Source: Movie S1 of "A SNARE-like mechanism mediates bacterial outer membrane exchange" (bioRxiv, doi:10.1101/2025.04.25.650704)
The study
M. xanthus cells recognise kin and swap outer membrane contents through the cell surface receptor TraA and its partner TraB. Earlier work showed that fluorescent TraA gathers into foci where cells touch. The authors use quantitative light microscopy to study how these proteins work.

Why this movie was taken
It belongs to the experiment on the make-up of the TraA foci. Cells lacking their own traA express functional TraA fused to monomeric superfolder GFP from the pilA promoter. In this experiment they were mixed 1:2 with unlabelled wild-type cells on a 1.5% agar pad; the caption does not say whether this clip shows the mixture. Single grey channel: brightness reports TraA-GFP, so unlabelled cells would not show. A 488-nm laser (0.5 kW/cm2) illuminates the field continuously, to excite and photobleach the GFP. Recorded at 67 Hz (15 ms per frame), played in real time. No clock or scale bar is visible; the stated camera pixel is 160 nm.

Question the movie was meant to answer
How does the signal of individual TraA-GFP foci change under continuous illumination, and what does that say about how many TraA molecules each contains?

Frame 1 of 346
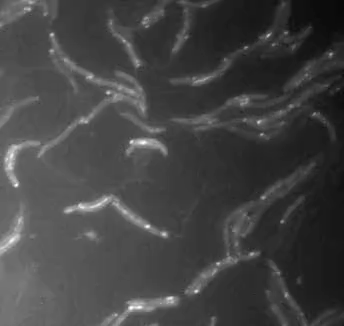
Myxococcus xanthus is a gliding, rod-shaped bacterium that identifies kin by touch. TraA sits on the cell surface and, in earlier work, binds matching TraA on a neighbour; with its partner TraB, it then promotes exchange of outer membrane proteins and lipids. Contact gathers the receptor into foci, but a focus is too small for light microscopy to resolve its members. The experiment therefore probes their number by bleaching: each GFP goes dark once, abruptly, so a few molecules should lose signal in countable steps, whereas many should fade almost smoothly from a high start.

At the outset, TraA-GFP occupies two pools. A dimmer signal runs along the whole of each cell, consistent with receptor spread through the envelope, although cytoplasmic autofluorescence may contribute. Over it lie compact foci of unequal brightness, which probably hold different numbers of TraA, though focus and uneven illumination also matter. Many foci lie where cells run side by side or overlap, as expected for receptors engaged across a contact. Others sit at poles or on cells that look alone; these could touch unlabelled partners, if present, or be clusters without a partner. This single frame cannot distinguish these, nor show how much bleaching has already occurred.

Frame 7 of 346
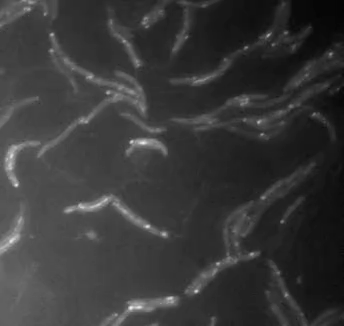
TraA-GFP stays in the same arrangement over these 90 ms: every focus that can be followed persists, and none goes dark in a clear single step. The light loss is a gradual dimming, strongest in the haze between cells. Because this haze lies outside the cells, it is probably fast-bleaching autofluorescence from the pad or medium, or out-of-focus light, rather than receptor. The cell bodies dim slightly too, but some of that is the same haze lying over them, so a focus's true loss can be judged only against its surroundings.

The foci therefore keep most of their GFP active, too early to separate few molecules from many. Their fixed positions fit clusters held at contacts, but only weakly: gliding at micrometres per minute would move a cell just nanometres in this time, and slow diffusion in the outer membrane would also barely show.

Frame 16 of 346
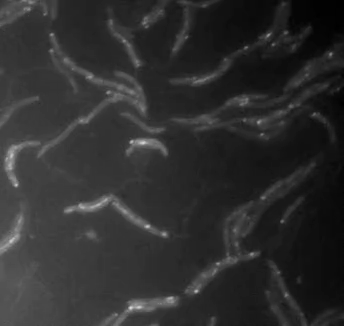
The TraA-GFP foci outlast another 135 ms of illumination. The bright ones, whether along cell contacts or at the poles of the curved and bent cells, keep their places and lose only about a tenth of their contrast; none that can be followed drops out. Meanwhile the haze between cells keeps fading, and the cell bodies lose less, so cells stand out more clearly. That difference supports the earlier view that most of the early loss is background fluorescence rather than receptor.

Two foci behave differently. One, where two cells of the straight chain meet, loses about a third of its contrast within some 60 ms while the focus beside it hardly changes; another, in the tight group at the pole of a short cell, loses nearly as much in about 30 ms. Both remain visible, so each still holds unbleached GFP. Such local, partial drops could be a few GFPs going dark close together, or TraA leaving the focus. Survival of the rest is only mildly informative: foci may contain several TraA molecules, or GFP may simply last much longer than a tenth of a second at this laser power.

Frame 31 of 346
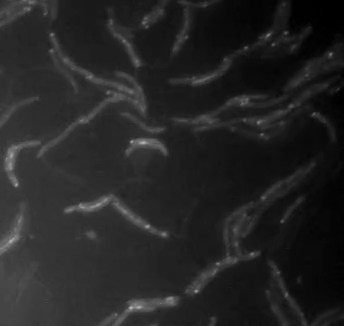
Bleaching now reaches the cells as well as the haze. Over these 225 ms the cell-wide signal fades gradually, most noticeably in the brighter bent and curved cells, so part of the dispersed TraA-GFP has probably gone dark, although fading autofluorescence and overlying haze contribute. Most followable foci still hold their places at contacts and poles. Some, such as those near the poles of the curved cells, look weaker, but none shows a convincing single-step loss.

The dispersed pool offers a rough internal reference: if its GFP bleaches like that in foci, a focus of many molecules should lose a similar fraction smoothly, while a focus of one or two should persist and then drop. After under half a second, both remain possible. Exchange of TraA between the pools should not restore much light, because the whole field is illuminated and incoming receptors have been bleaching too.

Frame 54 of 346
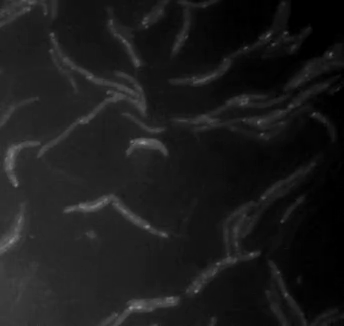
TraA-GFP is now bleaching within the foci as well as along the cell bodies. Over these 345 ms many foci weaken where they sit, and a typical one has lost nearly half its starting contrast. The one at the lower pole of the C-shaped cell fades over many successive frames rather than dropping at once, as does the dispersed signal around it. A parallel decline is what a cluster of several TraA-GFP molecules should give, since GFPs going dark at random blur into a gradual fall. Fading haze and cell-body signal beneath each focus would also smooth it, so this is suggestive, not a count.

Foci do not all fare alike. On the bent cell, both the polar focus and its neighbour still stand out at about half their start. The focus at the free pole of the long contacting chain loses about a quarter of its contrast within two exposures, and the spot at the shoulder of the arched cell loses a third in about 75 ms, while the bright focus next to it falls much less. Both survive, so they held more than the GFPs just lost, if bleaching is the cause. Foci in the contacting bundles persist, dimmer, after about 0.8 s, and none has visibly moved, so bleaching explains the general loss better than dispersal does.

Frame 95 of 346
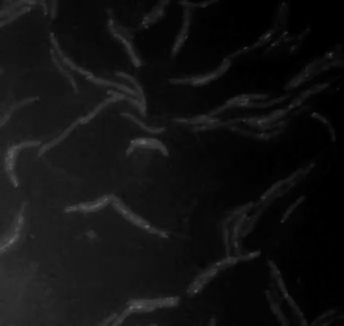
TraA-GFP keeps bleaching in place, and over these 615 ms the foci lose contrast as well as brightness. The one at the lower pole of the C-shaped cell is down to about a third of its starting contrast, though still about half as bright again as the cell beside it, and many cell bodies look smoother. If foci and cell-wide signal were the same GFP bleaching at the same rate, their ratio should hold, yet this focus has lost more than its cell. The cell-wide signal therefore probably includes slower-bleaching autofluorescence, which makes it a poor reference for TraA, although video compression may also blur faint foci.

The foci still differ. Several in the contacting bundles, and the one along the bent cell, remain visible after about 1.4 s, whereas weaker ones have merged with their cells. Most dim progressively, without spread along the cell. An exception is the focus at the pole of a short cell that looks alone: it loses over a quarter of its contrast within a frame or two, then holds. That could be a partial bleaching step, but the video codec increasingly repeats the same values at a focus and then releases the change at once. Overall the decline favours bleaching over dispersal and fits several TraA molecules per focus; faint last steps could go unseen.

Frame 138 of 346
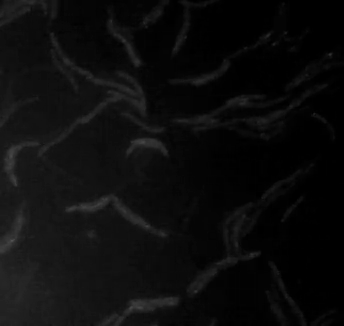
TraA-GFP is now largely bleached in many foci: over these 645 ms a typical focus falls to about a quarter of its starting contrast. The focus at the lower pole of the C-shaped cell is only about a quarter brighter than the cell body, and the speckling on that cell and the arched one has smoothed out, while the cell outlines persist. What remains along the cells is therefore probably increasingly autofluorescence, with some unbleached receptor. The focus on the bent cell has weakened over successive frames but still shows, without one clear drop.

After about 2 s, the clearest survivors include small foci in the contacting groups on the side of the field where haze is weakest. Foci there took about 1.2 s to lose half their contrast, against about 0.8 s where haze is strongest. A dimmer laser on that side, as the uneven haze hints, would do this by bleaching GFP more slowly. Longer survival thus need not mean more TraA, so comparisons across the field are less telling than those between neighbouring foci. No focus visibly moves or lastingly regains light, so nothing suggests appreciable replacement by unbleached receptor.

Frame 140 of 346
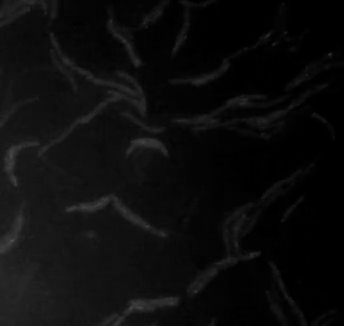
TraA-GFP does not change visibly over these 30 ms. The surviving foci, including the one on the bent cell and those in the contacting groups, keep their places, and none clearly drops out. The slight further evening-out of the cell bodies is no larger than the variation between neighbouring frames.

That stability says little about how many TraA molecules each focus holds. Foci have typically taken about a second to lose half their contrast, so only about 2% of the remaining GFP should bleach in two exposures. The exposures are short compared with the bleaching, so in the original recording a lone GFP going dark should appear as a drop within a frame or two, with long plateaus either side. In this compressed copy, however, most foci by now repeat identical values from one frame to the next, so a plateau or a sudden drop may come from the encoding as easily as from a GFP.

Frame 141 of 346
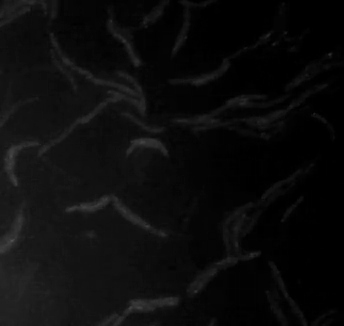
TraA-GFP shows no resolvable change over this single 15 ms exposure. The remaining foci, including those on the bent cell, on the cell cut off by the field edge and in the contacting groups, stay in place, and none drops out. Cell bodies and the haze between them look very slightly darker and smoother together. Because GFPs in separate cells bleach independently, such a small shared shift is more likely frame-to-frame variation or video compression than many receptors going dark at once.

The interval therefore adds nothing to the estimate of TraA number per focus. A real bleaching step would darken one focus while its cell and neighbours kept their brightness, and would stay dark in later frames; no focus does that here.

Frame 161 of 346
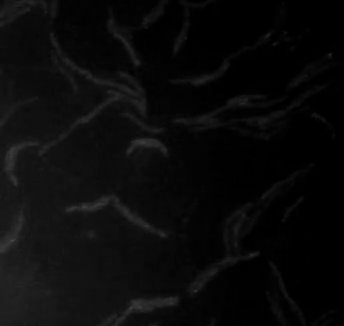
TraA-GFP keeps bleaching slowly where it sits. Over these 300 ms the cells lose only a little more light, and their bodies look slightly dimmer and smoother. A few weak foci sink further into their surroundings, notably the one at the lower edge of the large contacting bundle. Its signal is by now too close to that of the adjoining cells to tell one last GFP going dark from gradual loss.

The brighter survivors persist in place after about 2.4 s: the focus at the tip of the upper group, those in the chain beside it, and, faintly, the ones on the bent cell and the cell cut off by the field edge. A slowing loss is what random bleaching predicts, since each interval removes a similar fraction of a shrinking pool. A residue of slow-bleaching autofluorescence would also flatten the decline, so the remaining cell-wide signal is not a measure of unbleached TraA. No focus visibly recovers.

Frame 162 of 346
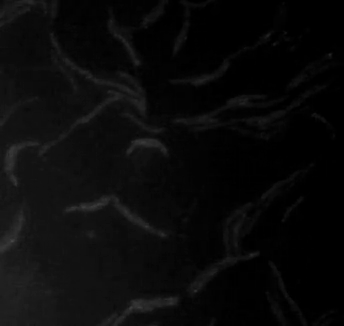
TraA-GFP does not change resolvably over this single 15 ms exposure. The foci still distinguishable from their cells, including those on the bent cell, on the cell cut off by the field edge and at the tip of the upper group, stay in place, and none drops out or regains light. The only differences are faint shifts in the haze and in the texture of the cell bodies, no larger than the variation between neighbouring frames, so they are not evidence of receptors bleaching or moving.

Stability is expected: with foci fading over one to two seconds, each remaining GFP has probably only about a one-in-a-hundred chance of going dark in one exposure. The interval therefore neither supports nor weakens the idea of several TraA molecules per focus.

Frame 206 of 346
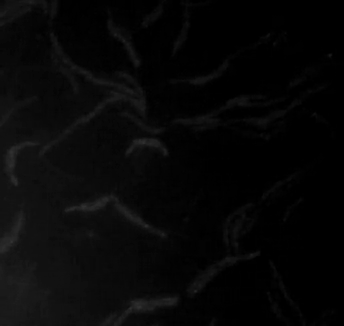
TraA-GFP is now near the end of its bleaching in most cells. Over these 660 ms the cell-wide signal keeps fading gradually, and on the side where haze is weakest several cells have almost sunk into the dark, helped by the recording's black level, which cuts off the faintest light there. The focus at the tip of the upper group stays in place, now nearly alone as the cell bodies beside it fade. A local cluster that outlasts the dispersed signal probably still holds at least one unbleached GFP.

The focus on the cell cut off by the field edge holds for about 150 ms, loses about a third of its contrast in one exposure, and then remains as a fainter spot at about half its initial contrast, while its cell dims only slightly. A polar focus beside the junction of the straight chain and the curved bundle goes further: after about 0.45 s it merges into its surroundings within three exposures and does not return. These are the sort of drops that one or a few GFPs would give, but compression now holds focus values for several frames and releases them together, so neither can be called a step. The bent cell's focus persists after about 3 s. Gradual early fading followed by uneven late losses fits foci with several TraA molecules, but gives no count.

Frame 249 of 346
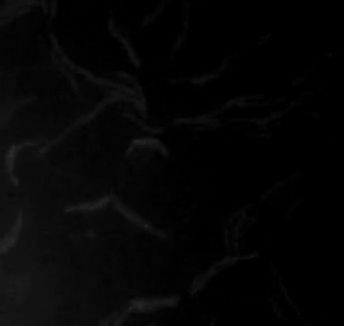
TraA-GFP is running out of unbleached molecules, and over these 645 ms the remaining light falls slowly. Cell bodies dim together, and those on the side with the weakest haze have almost vanished. What still outlines the brighter curved and bent cells is smooth and probably mostly slow-bleaching autofluorescence.

Few foci remain. The one on the bent cell stays in place after about 3.7 s, though weaker. The isolated focus beyond the upper group loses nearly half its light in one exposure about 240 ms into the interval, then holds at the lower level to the end. That looks like a bleaching step, but several other faint foci dip in the same exposure, which independent GFPs would not do, so compression probably contributes. A small focus near the lower pole of the cell beneath the looped group is barely distinguishable.

Such scattered survivors fit GFPs bleaching at random, and one long-lived GFP could keep a focus visible. Late survival therefore says little about how many TraA molecules a focus originally held; its starting brightness relative to one GFP's step would say more, but that step cannot be measured reliably here.

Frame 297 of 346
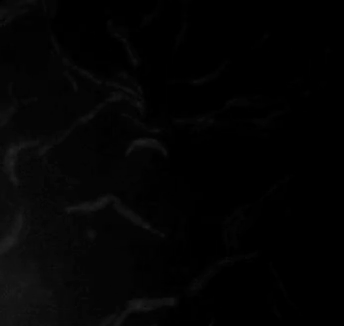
TraA-GFP has lost nearly all of its distinguishable foci, but the long-lived focus on the bent cell is not one of them. It blurs abruptly at the start of the interval, then shows again within a few frames and still marks the same place after about 4.4 s. That brief dip is not a final GFP going dark or a receptor recovering: many unrelated foci and the texture of whole cells change in the same single exposure, as a re-encoded picture would make them, not independent molecules. The isolated focus beyond the upper group falls sharply in that exposure and is later lost altogether, so its end cannot be separated from the same effect.

Cells on the dimmer side are almost gone, whereas the C-shaped, arched and bent cells keep a smooth, slowly fading glow. This is probably mostly autofluorescence, and the bent cell's remaining spot is either a last few unbleached GFPs or a local brightening of that glow. The cells themselves stay in place, so the foci were lost to bleaching and to the detection limit rather than to cells separating, and the receptor clusters, now dark, may well still be there.

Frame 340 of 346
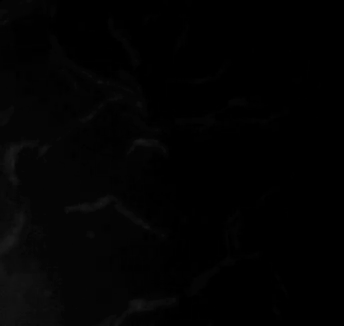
TraA-GFP is now essentially spent as a reporter. Over these 645 ms no focus can be followed down to a final loss, and the cells simply keep fading; a faint brightening still marks the old focus on the bent cell. The decline is slow at first, then the long contacting bundle turns patchy and the arched cell thins within the last 100 ms or so. Unrelated cells changing together cannot be independent GFPs bleaching, so that final drop is probably compression acting on very faint signal. A couple of specks left in the bundle could be surviving TraA-GFP, but they stand out mainly because the cells around them break up, so they are not recovery.

After about 5.1 s, the C-shaped, arched and bent cells keep their places and a faint glow, probably mostly autofluorescence. Overall, foci started bright and most dimmed progressively in place; a few lost a quarter to a third of their contrast abruptly yet survived. Both patterns favour several TraA molecules per focus. An actual number would need background-corrected traces from the raw recording and the step size of one GFP.

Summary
Myxococcus xanthus cells recognise kin by touch: in earlier work, TraA matched TraA on a neighbour and, with TraB, promoted outer membrane exchange. Here TraA-GFP starts as unequal foci, many along cell contacts and some at poles or on apparently lone cells, over a dimmer cell-wide signal. Bleaching drives the changes that follow. In the first 0.2 s the haze between cells fades most, probably medium autofluorescence or out-of-focus light. A typical focus loses half its contrast in about 1 s and three quarters by about 2 s, dimming in place with its cell. A few foci outlast 3 s, and the spot on the bent cell is still faintly marked at 5 s, when little else remains but cell outlines, probably mostly autofluorescence. Cells and traceable foci do not visibly move and no focus clearly recovers, so bleaching explains the loss better than dispersal. The receptor clusters may persist, dark.

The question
Partly answered. Most foci start bright and dim progressively in place (frames 1, 54, 95 and 140) rather than vanishing in one drop, which favours several TraA molecules per focus. A few lose a quarter to a third of their contrast within about 30 to 75 ms while their neighbours change much less, yet remain visible (between frames 7 and 16, and between 31 and 54); these may be a few GFPs lost close together. Later abrupt drops, such as those on the cell cut off by the field edge (162 to 206) and in the isolated focus beyond the upper group (206 to 249), are less trustworthy, because compression holds values for several frames and then releases them. Foci differ in brightness and lifetime, so numbers probably vary, though those on the less hazy side fade more slowly (half-contrast at about 1.2 against 0.8 s), probably from weaker illumination. The movie gives no copy number: that needs background-corrected raw traces and the brightness of a single GFP.

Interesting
1. Foci occur at poles and on cells that look alone. In earlier work isolated cells showed uniform TraA-GFP, foci needed TraA on both cells, and they disappeared soon after separation (PMC6626042), so hidden unlabelled partners or recent contacts are likelier than clusters without a partner. The foci are clear; their cause is uncertain. Test: label all cells with a second colour and score foci on cells with no neighbour.

2. Foci hold position for seconds, including several strung along one contact. They could be anchored, by partner binding or by the envelope; earlier bleaching experiments found TraA fluid on the surface but constrained at contacts, where unbleached receptor entered bleached foci (PMC6626042). I am fairly sure they show no visible movement, but not of anchoring. Test: track foci for minutes under dim light, and bleach single foci to measure exchange, with TraB altered in its predicted cell wall-binding domain rather than deleted, since foci do not form without TraB (PMC6626042).

3. The curved and bent cells start bright and remain visible longest. By about 2 s they had lost at least as large a fraction of their light as other cells, so their persistence may only reflect a bright start and the display's black level. They might make more TraA-GFP or contain more autofluorescence, perhaps through stress; thickness, focus or overlapping cells could also explain it. Confidence is low. Test: image traA-deletion cells without GFP under the same laser, with phase contrast and a viability dye.

